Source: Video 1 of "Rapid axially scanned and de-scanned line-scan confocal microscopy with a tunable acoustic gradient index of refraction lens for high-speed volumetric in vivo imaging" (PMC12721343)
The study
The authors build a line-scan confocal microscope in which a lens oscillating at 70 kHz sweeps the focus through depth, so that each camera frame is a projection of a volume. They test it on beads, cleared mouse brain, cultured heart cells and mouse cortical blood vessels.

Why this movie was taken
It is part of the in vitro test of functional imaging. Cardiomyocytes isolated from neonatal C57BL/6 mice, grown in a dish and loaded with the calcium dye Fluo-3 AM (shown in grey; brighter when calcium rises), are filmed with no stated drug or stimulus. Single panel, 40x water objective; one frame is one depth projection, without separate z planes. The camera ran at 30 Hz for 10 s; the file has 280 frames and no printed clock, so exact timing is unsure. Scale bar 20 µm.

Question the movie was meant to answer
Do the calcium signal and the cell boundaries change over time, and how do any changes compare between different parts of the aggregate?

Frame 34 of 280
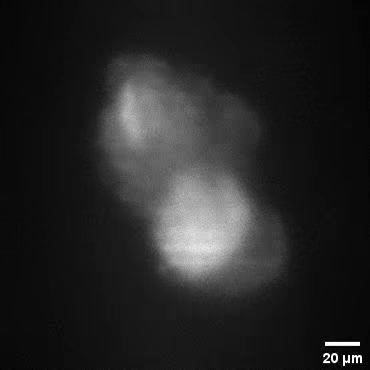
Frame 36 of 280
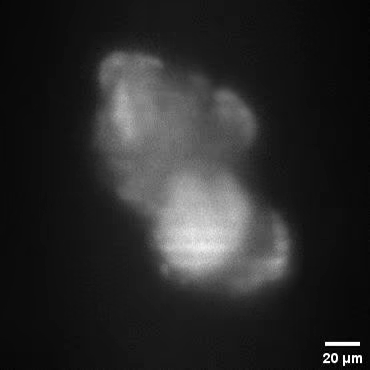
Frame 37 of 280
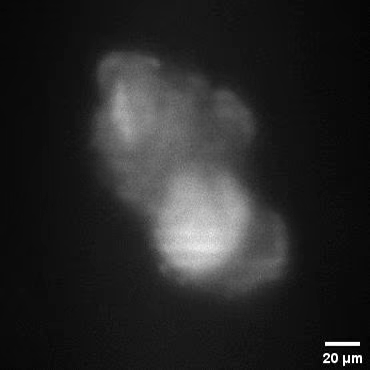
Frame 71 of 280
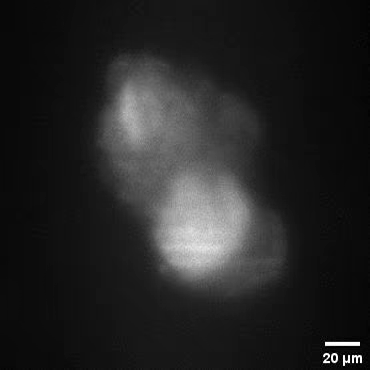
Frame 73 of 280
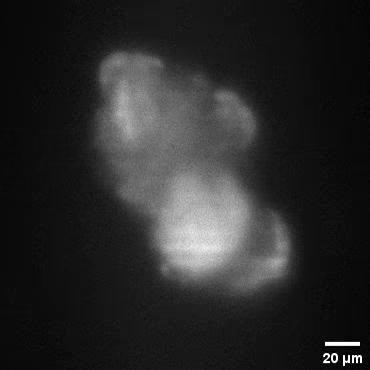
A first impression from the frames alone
Every responding part lies on the outside of the clump, and the brightest resting parts respond least. Seen: in frames 36, 72-73, 147 and 280, Fluo-3 rises in crescents and edge strips around the perimeter, including a small projection on the far side of the lobe. The bright lobe gains only a few percent and the patch hardly brightens. The flanking rim is dim at rest and has the largest relative rise. Known: a high baseline lowers fractional change, and Fluo-3 does not separate calcium from dye amount. Inference: a thin layer of healthy, excitable myocytes may wrap a core of rounded, dye-loaded or calcium-overloaded cells. Alternatively, core transients could be hidden by bright dye summed through depth. The notes treat the edge signal mainly as a feature within one cell; the recurrence at all perimeter sites suggests organisation of the whole clump.

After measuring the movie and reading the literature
Beating heart-cell clump flashes mainly at its edges
In one beating clump of newborn-mouse heart cells, all seven calcium flashes were far stronger in a few patches near the outer edge than in the bright interior, but a second clump in the same paper also responded in its bright inner part, and a healthy shell around a sick core was not shown.

What counts against the claim comes first. The tests that would settle it (depth-resolved calcium, a ratiometric dye, viability and troponin stains) cannot be run on these files. The one other clump, in Video 2, supports only half: its two outer responders fit, but its bright inner patch rises on 12 of 12 beats and resting brightness does not predict a weak response. Within this clump, the lobe and dim core do rise slightly on 6 of 6 complete beats, and the patch cannot be judged because it moves about 4 um and darkens even when tracked.

What is seen is still clear. The clump fires seven times, and in 7 of 7 events the dye brightens mainly at separate places near the outside. The flanking rim gains about 60 grey levels (179%), the end cap 44, the outlying cell 33, the margin 25 and the projection 19. The lobe gains 4-12 and the dim core 3-5, each about 4-5%. At threshold 20, 5 of 5 response peaks lie within 10 um of the outline, where random placement would rarely put them (P 0.004-0.014 over four thresholds; 0.02-0.05 by centroids). At one lower threshold a weak spot appears 13.7 um deep.

Contraction imitates signal, so I separated it three ways, the last with independently tracked displacement. The five edge sites hardly change; much of the left-edge brightening is movement. Dividing by a bright baseline is not the cause: the absolute rise is 9 to 16 times larger in the rim than in the lobe. Bright dye alone is not the cause either, since the dim core also gains little.

A healthy layer wrapping a sick core goes too far. The responders are patches with gaps. A simple shell should show 38-54% of the edge signal face-on, and 13% is seen, although this assumes even light collection over depth, which the authors do not claim.

My preferred account, at about 50%, is a few coupled myocytes near the outside of a mixed clump whose other cells cycle little calcium. Cell type, health and coupling are untested. Transients hidden in depth remain the main rival.

The paper plots two outer points in Fig. 4 and concludes that the entire aggregate contracts simultaneously, as reflected in calcium; the interior is not plotted, and the supplement has no heart cells. The nearest result I opened is a living outside and dead inside in human cardiac spheroids of at least 500 um. What is left as new is an edge-weighted calcium map in one much smaller clump: modest, and mainly a caution about sampling.

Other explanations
1. Depth and optics hide core transients (about 30%). For: one projection without planes; authors admit uneven axial response and depth-dependent loss; clump thickness unknown. Against: an added rise of 20 levels was recovered as about 20 in the lobe, dim core and patch; but this tests camera noise, not light lost in tissue, and in the patch it did not include movement.
2. Continuous healthy layer round a dying or calcium-overloaded core, the first reader's reading (about 10%). For: edge maxima; bright rounded lobe. Against: gaps, low face-on signal, weak dim core, and a clump about 90 x 140 um, small for diffusion-limited death.
3. Spread light from the edge makes the small lobe and core rise (plausible for part). Against all of it: farther than 20 um from active areas the calcium part is 5.4-6.3 inside and 0.6-0.8 outside the clump; scattering inside tissue was not modelled.
4. Contraction makes the edge signal (under 3% for the five main sites): they barely change under three treatments of movement. It does explain much of the patch darkening and left-edge rise.
5. Fractional arithmetic alone (under 3%): refuted by absolute rises.
6. Calcium-saturated dye in the lobe: included in the best explanation, cannot be separated from dead or non-myocyte cells.

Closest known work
Nearest: PMC10865285 (opened). Large human cardiac spheroids: living cells outside, dead cells inside by live/dead staining from day 2. Same outside-inside contrast. Differs: at least 500 um, human stem-cell myocytes with fibroblasts, staining rather than calcium; it also reports myocytes at the centre later. Left as new: an edge-weighted calcium map in a spontaneous mouse clump of about 90 x 140 um, one clump only.
PMC12721343 (source, opened): same movie; two edge sites plotted, interior not.
PMC7033479 (opened): some spheroid regions beat more strongly, outer cells align along the curve, small aggregates show non-synchronised calcium release; no core-versus-edge calcium map in the passages read.
PMC5929561 (opened): myocyte spheroids are myocyte-positive throughout, non-myocytes between them or in a very thin outer layer; against general sorting of myocytes outward.
PMC4290493 (opened, a check, one passage; abstract): calcium variation between neighbouring myocytes in whole mouse heart.
PMC4922542 opened, no matching passage.

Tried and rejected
Duplicate, splice and saturation checks: nothing found. Optical flow kept the edge signal, but is unreliable where brightness changes. Separation using the patch as movement signal is circular for the patch; I redid it with tracked displacement and withdraw the earlier claim that the patch has no transient. A first attempt at that test failed on a software error. Simple shell model rejected as a full fit. Position alone: at resting levels 75-95 the rise is 10-13 from the edge to 24 um deep and 6.9 deeper, so depth matters little there until deep inside. Ten literature searches gave no calcium map matching this pattern.

